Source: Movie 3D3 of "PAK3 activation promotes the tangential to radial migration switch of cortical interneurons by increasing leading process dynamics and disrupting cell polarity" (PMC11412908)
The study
The authors express mutant forms of PAK3 in embryonic mouse interneurons from the medial ganglionic eminence (MGE), locked either kinase-active (PAK3-ca) or kinase-dead (PAK3-kd, K297L), and follow their shape and migration in co-cultures, brain slices and embryos.

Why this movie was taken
It is one of three matching slice movies (eGFP control, PAK3-ca, PAK3-kd); this one is PAK3-kd. An E13.5 MGE explant electroporated with eGFP-PAK3-kd was grafted in the lateral cortex, at the pallium/subpallium boundary, of a wild-type coronal forebrain slice from an E14.5 embryo. The slice was cultured for about 24 h before imaging on an epifluorescence macroscope. Single greyscale panel: bright signal is eGFP fused to PAK3-kd, marking electroporated cells; host cells are unlabelled. One frame per 10 min; the printed clock runs from 10:00 to 20:20 h (its zero is not stated). No scale bar or anatomical labels in the frames.

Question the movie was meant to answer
Where do the labelled cells go in the slice over time, along what paths and in which directions, and do their paths or shapes change?

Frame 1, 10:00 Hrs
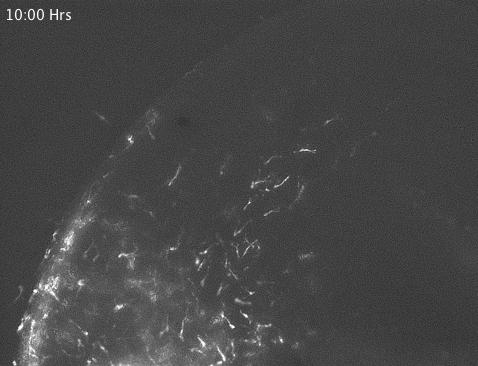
MGE-derived interneurons are migrating through a cortex that is itself unlabelled, so only grafted cells carrying eGFP-PAK3-kd are visible. Normally these neurons enter the pallium tangentially, through a superficial stream in the marginal zone and a deep one in the intermediate/subventricular zones, and later turn into the cortical plate. Each extends a leading process, which branches to sample guidance cues, and then pulls its nucleus forward in jumps using actomyosin and microtubules. PAK3, an effector of Rac and Cdc42, regulates this cytoskeleton. Locking its kinase off tests whether process shape and route choice depend on its activity; the mutant may compete with endogenous PAK3, but it could still act as a scaffold.

After roughly a day in culture, the cells have already dispersed. The densest signal, toward the ventral side, probably lies nearest the graft, which is not clearly identifiable. From there, labelled cells line the curved, presumably pial surface, while a second, looser file runs deeper, with its front cells well separated. Fewer cells occupy the tissue between, probably the cortical plate. Most look elongated, with a bright soma and one thin process, and many in the deep file lie along its axis; a few appear forked, though overlapping cells could mimic branches. Direction and speed cannot yet be read.

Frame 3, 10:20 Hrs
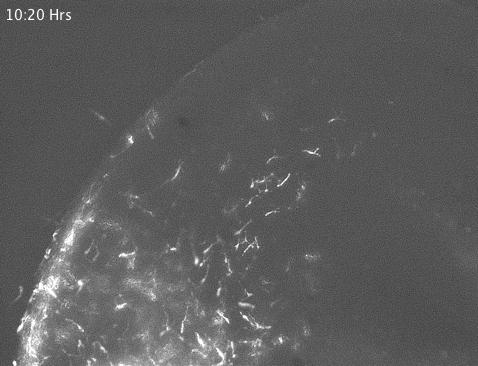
The deep-stream interneurons are advancing away from the presumed graft side, so kinase-dead PAK3 has not abolished movement in these cells. In 20 minutes the bright cell near the front of the deep file moves forward by a fraction of its own length. Its forward end, nearly straight before, now splits into two short arms. This single isolated cell makes true branching more convincing than overlap, and probably reflects a leading process sampling alternative routes. A few cells beside and behind it also shift slightly in the same direction.

Between the two streams, an elongated cell shifts its bright body dorsally and leaves a fine process pointing back toward the graft. This fits the cell body moving forward before the rear retracts, although the nucleus itself is not labelled.

The bright cell farther along the pial surface stays put, and the superficial band shows no clear advance. One short interval cannot separate a pause from a real difference between streams. The overall brightening includes the background, so it does not indicate more eGFP-PAK3-kd.

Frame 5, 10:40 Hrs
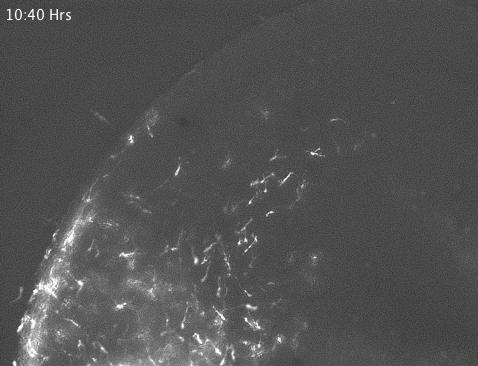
The deep-stream interneurons keep moving by bringing the cell body up into a process already laid out ahead. In the forked cell near the front, the bright body has slid up to the branch point, with both arms still extended, so the cell has not yet visibly chosen a route. In other work, one branch is usually then stabilised and the other withdrawn.

Closer to the graft side, a rod-shaped cell shortens into a compact, brighter body shifted toward the deeper tissue, apparently trailing a thin process. This cell crosses the main dorsal course of the deep file, so headings are not uniform. A neighbouring long cell draws in its deep-pointing end, and another farther along the file also shortens; tilting out of focus could contribute. The cell between streams has become compact above its long rear process but barely advances, which suggests a pause between jumps.

The bright pial cell remains in place, and the superficial band still shows no net advance.

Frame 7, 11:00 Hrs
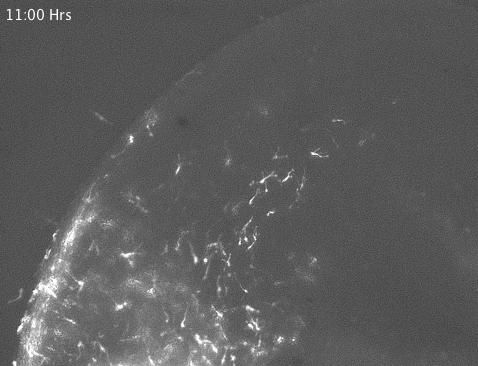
The forked deep-stream interneuron now seems to be settling on one route. It kept both arms for the first ten minutes, but by 11:00 one process dominates, the arm angled toward deeper tissue. The other is no longer distinct, while the cell body has barely advanced. This fits stabilising one branch and withdrawing the other, so kinase-dead PAK3 probably does not block that choice here, although an arm could have left focus.

Nearby cells mostly remodel in place. A straight cell behind it becomes sinuous, and nearer the graft an irregular cell rounds into a bright ball, either retracting its processes or tilting end-on.

The cell between streams has nearly lost its long rear process while keeping its forward one. Its body barely moves, so rear retraction appears to lag behind the earlier advance, though fading below detection is possible.

The bright pial cell remains stationary, and the superficial band shows no clear net advance.

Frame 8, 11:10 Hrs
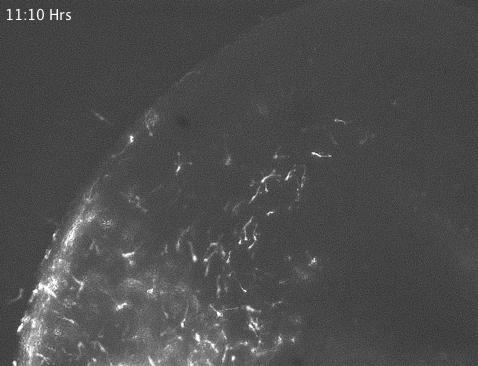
The forked deep-stream interneuron now holds one route: a single, longer process runs on from its body and reaches slightly farther, with no second arm visible. This strengthens the earlier reading of branch selection, although the body has hardly followed, so process growth again precedes movement of the cell body. One interval without a fork does not make the choice final.

The cell nearer the graft that looked like a bright ball now has a slender process pointing dorsally and toward the deep tissue. Its rounding was therefore brief, either a pause before regrowing a process or a tilt out of the focal plane. Closer still to the graft, a long thin process now spans the gap between two bright cells, crossing the main dorsal course; which cell owns it is unclear.

The cell between streams stays in place, but a faint side arm pointing toward deeper tissue, first detectable at 10:50, is now distinct beside its dorsal process, possibly a new exploratory branch. The bright pial cell and superficial band show no clear advance; overall dimming includes the background, so it does not indicate eGFP-PAK3-kd loss.

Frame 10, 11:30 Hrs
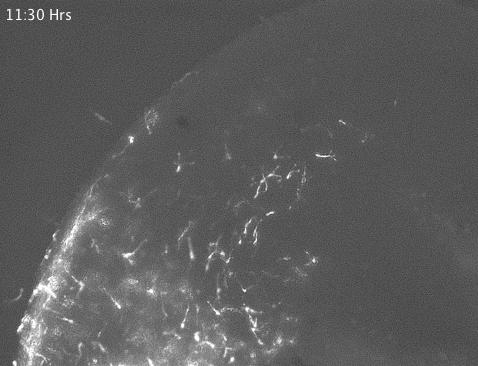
The deep-stream interneurons keep alternating between probing and pulling forward. The front cell moves on a little and its process forks again at the tip, so branch selection here is temporary. Repeated splitting and pruning would let it steer continually, and kinase-dead PAK3 has not stopped that here. Behind it, a long cell draws its rear end dorsally, probably as its contents move forward, while crossing processes around it make branch ownership uncertain.

Nearer the graft, a compact cell polarises toward the pial side: a faint process becomes a distinct, thick one and the cell turns into a tapered rod. Its bright rear end stays put, so it has reshaped without yet translocating. A neighbour extends its process in a different direction, dorsally and toward deeper tissue, so headings remain mixed between the streams.

The side arm of the cell between streams persists and lengthens slightly toward deeper tissue, supporting a true branch, but its body stays parked. The bright pial cell and superficial band show no clear advance.

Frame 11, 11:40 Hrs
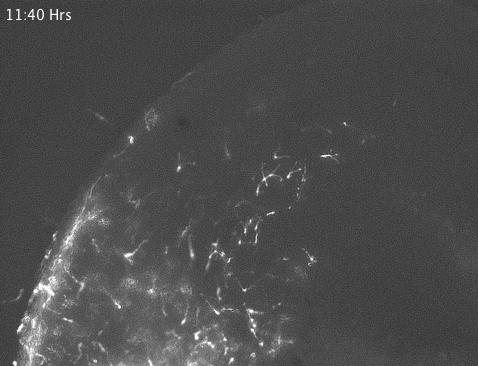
The front deep-stream interneuron now draws its cell body toward the fork it laid down at 11:30. Its rear end comes forward more than its front, shortening the gap to the branch point, and both arms stand out clearly. This repeats the 10:40 step: probe first, bring the body up, choose later. In other work, actomyosin contraction behind the nucleus drives such advances; kinase-dead PAK3 has not prevented the displacement here.

Just ahead, a short rod-shaped cell becomes compact near its forward end, with a faint process leading farther on, as if its contents have shifted forward. Behind the front cell, another interneuron lengthens a side-directed process from a body that stays put, while a long cell near it slightly draws in its graft-facing end.

Between the streams, most bodies hold position and the earlier side arm persists. Thinner-looking processes there partly reflect overall dimming, so they are not clear retractions. The bright pial cell and superficial band still do not advance.

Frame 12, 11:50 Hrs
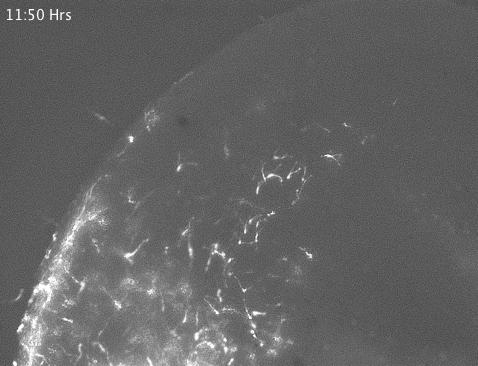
The front deep-stream interneuron completes the step begun at 11:40: its bright body now sits at the fork, its rear has come forward, and the arm angled toward deeper tissue has lengthened. As at 10:40, the body arrives with both arms still extended, so the route choice remains open.

Behind it, the arched cell becomes thicker and brighter along its curve, while a crossing process disappears. The cell body has probably moved into one process, though the lost one may belong to a neighbour. The beaded cell beside it draws up its graft-facing end and probes farther ahead. Lower in the file, a cell with several short processes simplifies to a compact body with one process, as if pruning its branches.

The cell between streams stays put but builds up its side arm, which lengthens toward deeper tissue and becomes continuous with the body. Its original dorsal process is fainter but still present against a brighter background, so the cell is keeping two routes open and has not turned. The bright pial cell and superficial band still show no advance.

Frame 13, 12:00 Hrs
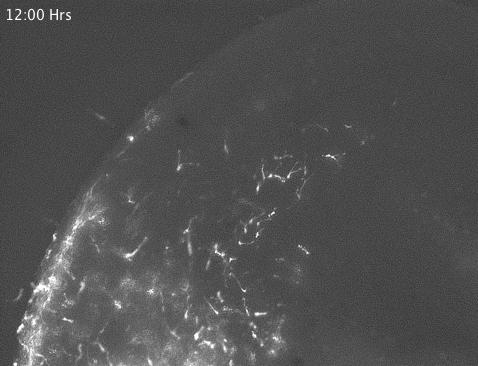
The interneurons between the streams are mostly changing their processes, with little displacement of their bodies. Near the graft, a small cell now shows a long, thin process reaching dorsally, ending in a small V, while its body barely moves. This is probably leading-process growth with a branching tip, although so much length in ten minutes could partly be refocusing. Closer to the pial band, two cells lose most of the fine process pointing pialward, one of which had linked its cell to the band. The parked cell farther dorsal keeps its distinct dorsal process while its side arm grows a little farther toward deeper tissue, so it is still holding both routes.

In the deep stream, the front cell's arm toward deeper tissue looks weaker than its forward arm, but both persist and the whole frame is dimmer, so no route has been chosen yet. The arched cell flattens and meets its neighbour, and the beaded cell draws up its rear. An isolated cell on the deep side moves pialward and dorsally, pulling its rear end up behind it. The superficial band still does not advance.

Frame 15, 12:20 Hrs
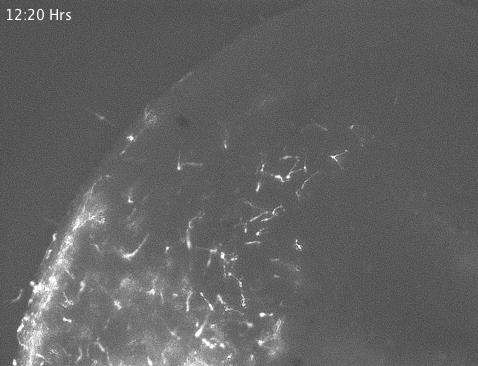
Several interneurons near the graft now bring their bodies up into processes already laid out ahead. In the lower deep file, one bright body steadily shortens the gap to its process tip, and the cell behind it follows dorsally; they share a path but need not touch. To the pial side, a rod-shaped cell first shows a bright tip, then shifts its body toward it, heading obliquely toward the pia. Closer to the pia, another cell moves its body forward as a bright swelling ahead of it disappears. In other work, such swellings hold the centrosome and Golgi before the nucleus follows (PMC4522564); neither is labelled here.

The front cell retracts its rear while both arms stand out, so its route choice is still open. The isolated deep-side cell continues pialward and dorsally, sprouting short branches. Kinase-dead PAK3 therefore still permits branching and body advance in these cells. The parked cell between streams keeps extending its side arm, which now reaches about a cell length toward deeper tissue and outweighs the fading dorsal process, though the body has not moved. The superficial band shows no clear advance.

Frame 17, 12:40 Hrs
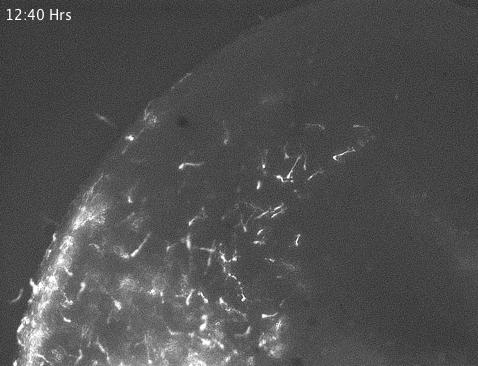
Several interneurons now resolve their process choices and pull forward. The front deep-stream cell kept both arms at 12:30, but by 12:40 it has lost the one angled toward deeper tissue and lengthened the forward one. Its body hardly advances, so process selection again precedes translocation. A neighbour behind it draws up its long rear end and moves dorsally, while the isolated deep-side cell simplifies its short branches into one rod.

Between the streams, the parked cell finally turns: its original dorsal process disappears between 12:30 and 12:40, and its bright body tilts into the side arm it has been lengthening toward deeper tissue for almost two hours. It built the new leading process first and gave up the old one afterwards. Near it, a compact cell grows a process toward deeper tissue, and a bent cell shifts its bright body into its dorsal arm.

Kinase-dead PAK3 thus still permits pruning and turning here, although timing cannot be judged without the control. The bright pial cell and superficial band show no clear advance.

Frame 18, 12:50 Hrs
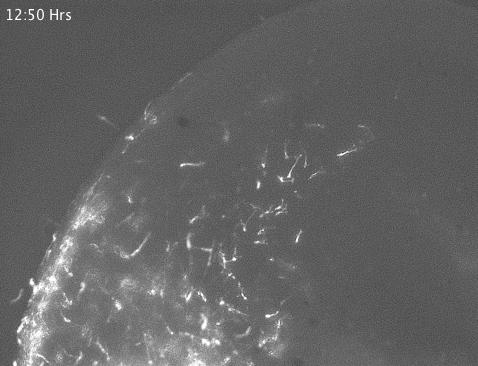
The turned cell between the streams now straightens: its tilted bright body comes into line with the process pointing toward deeper tissue, forming one nearly straight rod. It has hardly moved forward, so its axis is now reset but translocation has not followed.

The front deep-stream interneuron instead pulls up its rear while its tip gains a little. The body thus begins to follow the process selected at 12:40, probably through rear contraction. Behind it, the parallel rods shorten and become irregular, with small arms at their dorsal ends; they may be advancing and branching, but their closeness leaves ownership unclear. The isolated deep-side cell lengthens dorsally.

Nearer the graft, a rod-shaped cell gains a second arm, making a V, which is probably a new branch unless a neighbour has come into focus. Kinase-dead PAK3 therefore still permits both alignment and advance here. The bright pial cell and superficial band remain without clear advance, and the overall brightening includes the background.

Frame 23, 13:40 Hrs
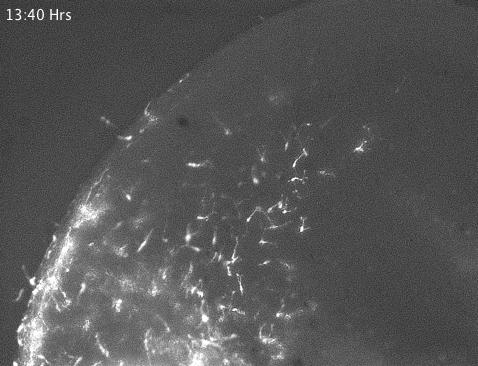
Translocation now follows the reorientations seen earlier. The turned cell between the streams, aligned but parked at 12:50, starts moving toward deeper tissue from about 13:10-13:20, its rear drawing up and its bright body shifting into the process ahead, which ends in a frayed tip. It advances by only a fraction of its length.

The front deep-stream interneuron pulls up its rear by about 13:20, then compacts with short arms and nearly stops: a contraction step, then a return to probing. Farther ahead, a faint cell that had shown only as a small spot now displays a fine dorsal process, so labelled cells already lie beyond the one I follow as the front. The isolated deep-side cell also advances dorsally and branches again, while behind the front cell a rod moves dorsally and forks at its leading end.

Nearer the pia, the bent cell separates from its hooked rear by 13:10 and straightens, though the hook may belong to a neighbour.

The bright pial cell reshapes, extending outward without advancing. The superficial band does move: a thin leading process at its dorsal end pushes farther along the pia, and the label behind it follows slightly. Kinase-dead PAK3 thus permits repeated cycles of branching and translocation here; whether it alters their rate needs the control.

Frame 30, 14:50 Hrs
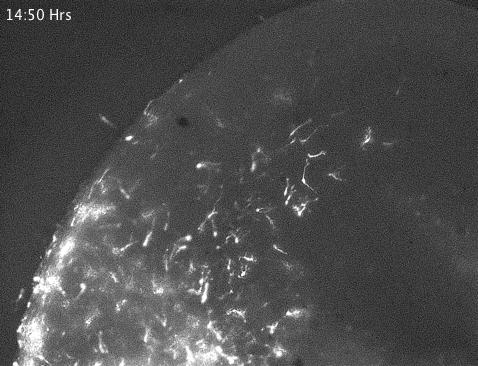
Several deep-stream interneurons make net dorsal advances over these 70 minutes. The front cell ends its near-stop: it lays out an arched forward process by about 14:20, and its body then moves slightly dorsally and compacts. A short segment remains ahead, either a process tip with its link out of focus or a second cell. Behind it, neighbours lengthen dorsally into long, often forked rods, while the isolated deep-side cell moves up toward the group and grows several short arms.

In the lower deep file, a bright body rises steadily into its long dorsal process, leaving a shorter, thicker club, as expected for body translocation. Nearby, crossing processes break into beads after about 14:30, possibly by retraction, damage or loss of focus.

Between the streams, the turned cell compacts its body at the rear and stops advancing by about 14:00. Another cell rotates from crosswise to obliquely dorsal.

The bright pial cell rounds up in place, but the superficial stream behind it advances by about half a cell length: a swelling shifts forward along the leading process at its dorsal end, and label fills in behind. The marginal-zone route is therefore slow, not static.

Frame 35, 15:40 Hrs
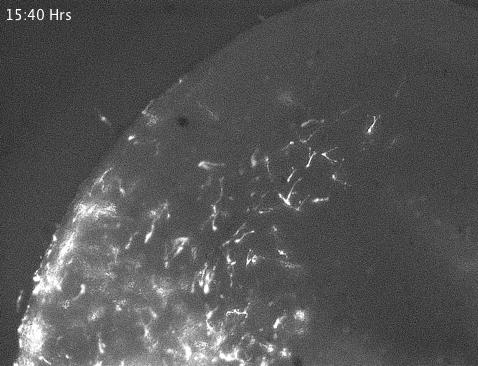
Deep-stream interneurons now turn branched shapes into directed advances. The front cell prunes its short arms into one dorsal process that forks at its tip, and its body moves up by about half a cell length. The faint segment ahead stays separate and shifts on its own, so it is probably a second cell, not this cell's process tip.

Behind it, the long sinuous rod loses its graft-facing length, mostly by 15:30, and ends as a compact body with a short dorsal process. This fits rear retraction with translocation; the branched piece it briefly touched was already a separate cell at 14:50. The many-armed deep-side cell draws its arms into a thick bar and moves pialward, meeting a rod that points dorsally so that the two form a V; whether this is one cell or two is unclear. Lower in the file, another multipolar cell becomes a rod pointing dorsally and deeper. Kinase-dead PAK3 therefore does not lock these cells into a branched state.

The turned cell between the streams remains parked, splitting its process into two arms. The bright pial cell extends a faint inward process, perhaps probing the cortical plate, but its body hardly moves, and the superficial stream barely advances in this interval.

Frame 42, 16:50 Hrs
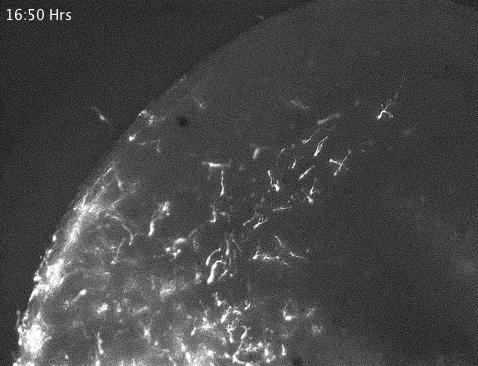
The deep-stream interneurons keep alternating between advance and probing, and several tangled shapes separate as cells move at different rates. The front cell elongates as its body moves dorsally, then compacts by 16:50 with short arms, its tip now close to the faint cell that has lain farther ahead since early on. The short segment on its deep side drifts steadily dorsally by more than half a cell length, confirming a second cell.

Behind the front, the V parts at about 15:50 into two bodies, each with its own process, so it was two touching cells; both move dorsally. A compact crosswise cell beside them appears to gain a dorsal process, though a neighbour comes alongside it. Closer to the pia, a bright body separates from a beaded chain and rises slowly into its thin dorsal process. Between the streams, the turned cell resumes its inward course after about two and a half hours parked, pulling up its rear at 16:40-16:50. Kinase-dead PAK3 still permits these advances.

From the superficial band, a long arched process becomes distinct, curving inward with a bright end, perhaps a cell leaving the band or one coming into focus. The band's dorsal end gains about a quarter of a cell length along the pia.

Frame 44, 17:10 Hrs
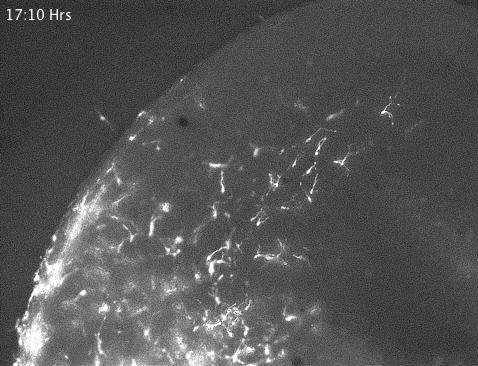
The deep-stream interneurons now mostly branch, while a few bodies still step forward. The front cell's body moves slightly dorsally and its short arms fan out in several directions, as if it is trading directed growth for local probing; the faint cell ahead of it dims but stays where it was. Behind it, the crossed pair overlaps into a compact, star-like shape, two rods lying side by side make a V, and a third cell extends a long process that arches and bends toward deeper tissue.

Advance continues alongside: a dim rod nearer the pia draws up its rear and shifts dorsally. In the lower file, the club-shaped cell brings its bright body up while its process turns sharply toward deeper tissue. The turned cell between the streams holds its rear but sends a thin process onward and dorsally. Kinase-dead PAK3 thus still permits displacement from branched shapes.

Between the streams, a curved cell rounds up. The arched process from the superficial band breaks into segments without a clear advance, so a cell leaving the band is not supported yet. The bright pial cell and the superficial stream hold over these twenty minutes.

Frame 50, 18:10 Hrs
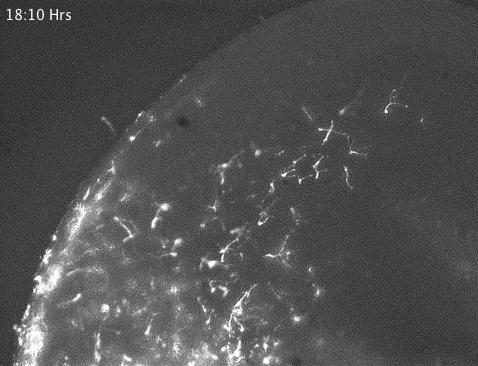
Several deep-stream interneurons turn overlapping shapes into separate advances, and their headings differ. The star-like pair parts by about 17:40: one bright cell moves dorsally and keeps two arms, while a sinuous rod remains behind, then swings lengthwise and drifts toward deeper tissue. Beside them, a rod draws its body up dorsally while its neighbour, whose arched process already bent toward deeper tissue, moves up along that process; by 18:00 they lie across each other, so the crossed arms belong to two cells. A many-armed cell farther back stretches along the dorsal course, then advances and forks. The front cell loses its deeper-pointing arm and keeps the others, but hardly moves. The second leading cell, on its deep side, advances about half a cell length. Two cells on the deep edge drift toward deeper tissue.

The turned cell from between the streams now arrives at the deep file: its rear pulls up, and its process swings dorsally. It has crossed inward about two cell lengths since 12:50, so a cell can leave the presumptive cortical plate for the deep stream.

At the superficial stream's dorsal end, a rod from just beneath the band moves pialward and dorsally to join the front, and the front edges forward. Kinase-dead PAK3 permits all this turning and displacement here.

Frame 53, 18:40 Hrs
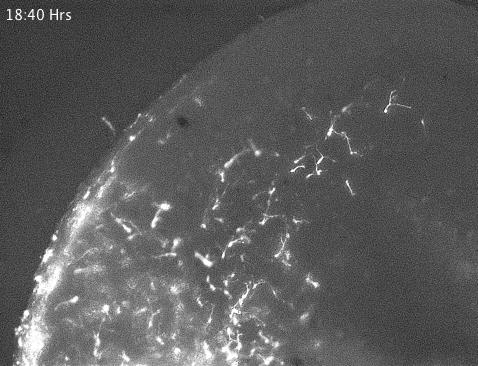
The deep-stream interneurons again prune branches and commit to single processes, with headings that still differ. The rod that had begun drifting toward deeper tissue keeps going: over these thirty minutes its dorsal end is drawn in and its body slides by most of a cell length into the process pointing deeper and back toward the graft side. The shift is spread over several frames, so it reads as continuous rear retraction; at ten-minute sampling, small jumps could be hidden, and the nucleus is unlabelled. The two deep-edge cells also keep drifting away from the dorsal course. The second leading cell halts and extends a process toward deeper tissue, away from its earlier heading.

Of the two crossing cells, the one that came from the pial side finishes pulling up its rear, so the pialward arm disappears while a process toward deeper tissue remains. Lower down, a bright cell withdraws its deeper arm and becomes a rod pointing pialward and dorsally. The front cell lengthens one side arm without moving. The newly arrived cell from between the streams points its process dorsally along the deep file.

Kinase-dead PAK3 thus still permits redirection and displacement. The superficial front moves little, but a bright group behind it is shifting dorsally along the pia.

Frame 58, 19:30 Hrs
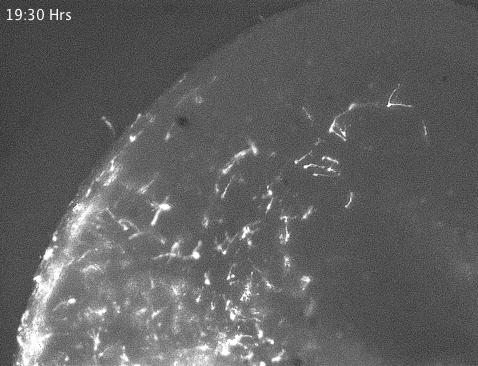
The deep-stream interneurons prune tangled shapes into separate rods, and several follow with short advances. The front cell's body shifts slightly dorsally, spreading two arms into a wide V. Behind it, a thin process becomes continuous between the front cell and its neighbour by about 19:10; it could be the neighbour's new leading process or the front cell's trailing one. The long deeper-pointing arm of that neighbour shortens from its far end. The bright cell freed from the star had sat at that end, so this is probably that cell pulling up its rear and moving pialward and dorsally toward the neighbour. The many-armed group behind resolves into rods lying mostly crosswise, so this simplification does not restore a shared dorsal heading.

Farther back, one cell steadily draws up its rear and moves dorsally. On the deep edge, the graftward-drifting rod continues by more than half a cell length, and the second leading cell now moves its body into the deeper-pointing process, reversing its course.

Between the streams, a thick rod retracts its deeper-pointing end, shifts pialward and rounds up by 19:20 beneath a new dorsal arm. Kinase-dead PAK3 still permits this remodelling. The bright pial cell holds, but the group behind the superficial front advances about half a cell length along the pia, and the front moves with it.

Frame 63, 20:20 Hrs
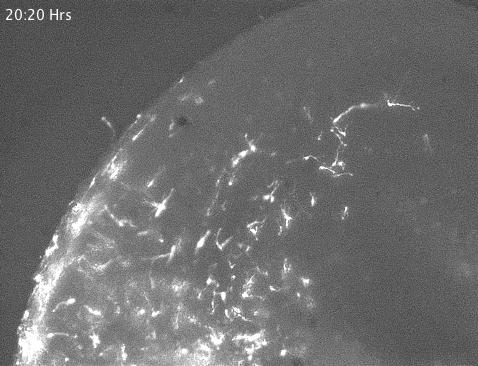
The deep-stream interneurons finish the movie still selecting processes and advancing along different paths. The front cell progressively loses its pialward arm by 20:20 and lengthens the forward one while its body holds. Behind it, a bright swelling moves along the thin process toward that cell, and its former rear draws up. This favours the process being the neighbour's leading process, although the swelling need not be the nucleus. The crosswise rods join into a branched shape through a new process, so their separation was temporary, though ownership is unclear.

Between the streams, the rounded cell elongates into its new dorsal arm, parts from the crosswise process by 19:50 and advances slightly, completing its redirection. Nearer the pia, a bright-headed cell draws up its graft-facing rod while a dorsal arm grows, preparing to move dorsally. On the deep edge, one rod advances dorsally, while the graftward-drifting rod and the second leading cell continue their retreat.

The bright pial cell lengthens along the surface. The superficial stream's dorsal end keeps advancing, and a bright group fills in just behind it, closing much of the gap to that cell. Kinase-dead PAK3 permits branching, pruning and movement in both streams here; rate or route defects require the control.

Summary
MGE interneurons migrate by extending a branching leading process, selecting a branch, then pulling the cell body forward. PAK3 acts on this cytoskeleton downstream of Rac and Cdc42. By 10:00, cells carrying eGFP-PAK3-kd had already formed a dense superficial band and a looser deep file, with fewer cells between. The deep front cell forked at 10:20, brought its body to the fork by 10:40, and favoured one arm at 11:00–11:10. It forked again at 11:30, pulled up again by 11:50, and dropped an arm at 12:40. It covered about four cell lengths in all, but its net speed fell to roughly a third after 16:50, when it mostly probed. A cell between the streams grew a side arm toward deeper tissue from 10:50, turned into it at 12:40, paused from about 14:00 to 16:40, and joined the deep file by about 18:10, then pointed dorsally. The superficial stream also advanced along the pia, slowly, by two to three cell lengths, with one rod joining its front from below at 17:30–18:10 and a bright group filling in behind it by 20:20.

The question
Largely answered for paths. Deep cells travel mainly dorsally, away from the presumed graft. Exceptions are clear: one rod slides deeper and graftward from about 18:00, a second leading cell reverses after 18:00, and other cells turn pialward or inward. Superficial cells follow the pia. Process alignment in the dorsal deep file is highest before about 11:30, lowest around 12:00–15:30 and partly restored later, so there is no steady late loss of direction. Shapes change constantly: processes fork, prune and redirect, often before the body moves. Kinase-dead PAK3 therefore permits branching, turning and movement. In the matching eGFP control slice, labelled cells are more numerous and spread more evenly in depth. Here the tissue between the streams, probably the cortical plate, stays comparatively sparse, filling only slightly. In the PAK3-ca slice most label remains at the bright graft. These are single slices with different labelling and graft position, so they suggest a layer difference but do not measure speed or branching defects.

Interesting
First, a new process was built before the old was given up, in the cell that turned at 12:40 and at the front cell's forks (10:40, 11:50), where the body arrived with both arms extended. Body advance may not require completed branch choice. I am fairly confident of the sequence in these cells, not its generality. Labelling nuclei and centrosomes and imaging every minute or two, with controls, would test it.

Second, cells stay sparse between the streams although one crossed that tissue inward. CXCL12 acting through CXCR4 and CXCR7 normally holds interneurons in the streams and delays their entry into the cortical plate (PMC10538647). Kinase-dead PAK3 might reduce entry into the plate or shorten cells' stay there; sparser labelling or fewer cells could also explain it. Confidence in the pattern is moderate, in a cause low. Matching label density, counting by layer in many slices and blocking CXCR4 would separate these. Dlx1/2 normally repress PAK3 during migration (PMC10538647), so low PAK3 activity allowing movement here would be expected.

Third, by 20:20 a swelling had moved along the neighbour's process reaching toward the front cell. Followers may use another migrating cell, or its track, as a guide. This is speculative, because contact is unresolved. Two-colour mosaic labelling with high-resolution z-stacks, then ablating the leader, would test it.

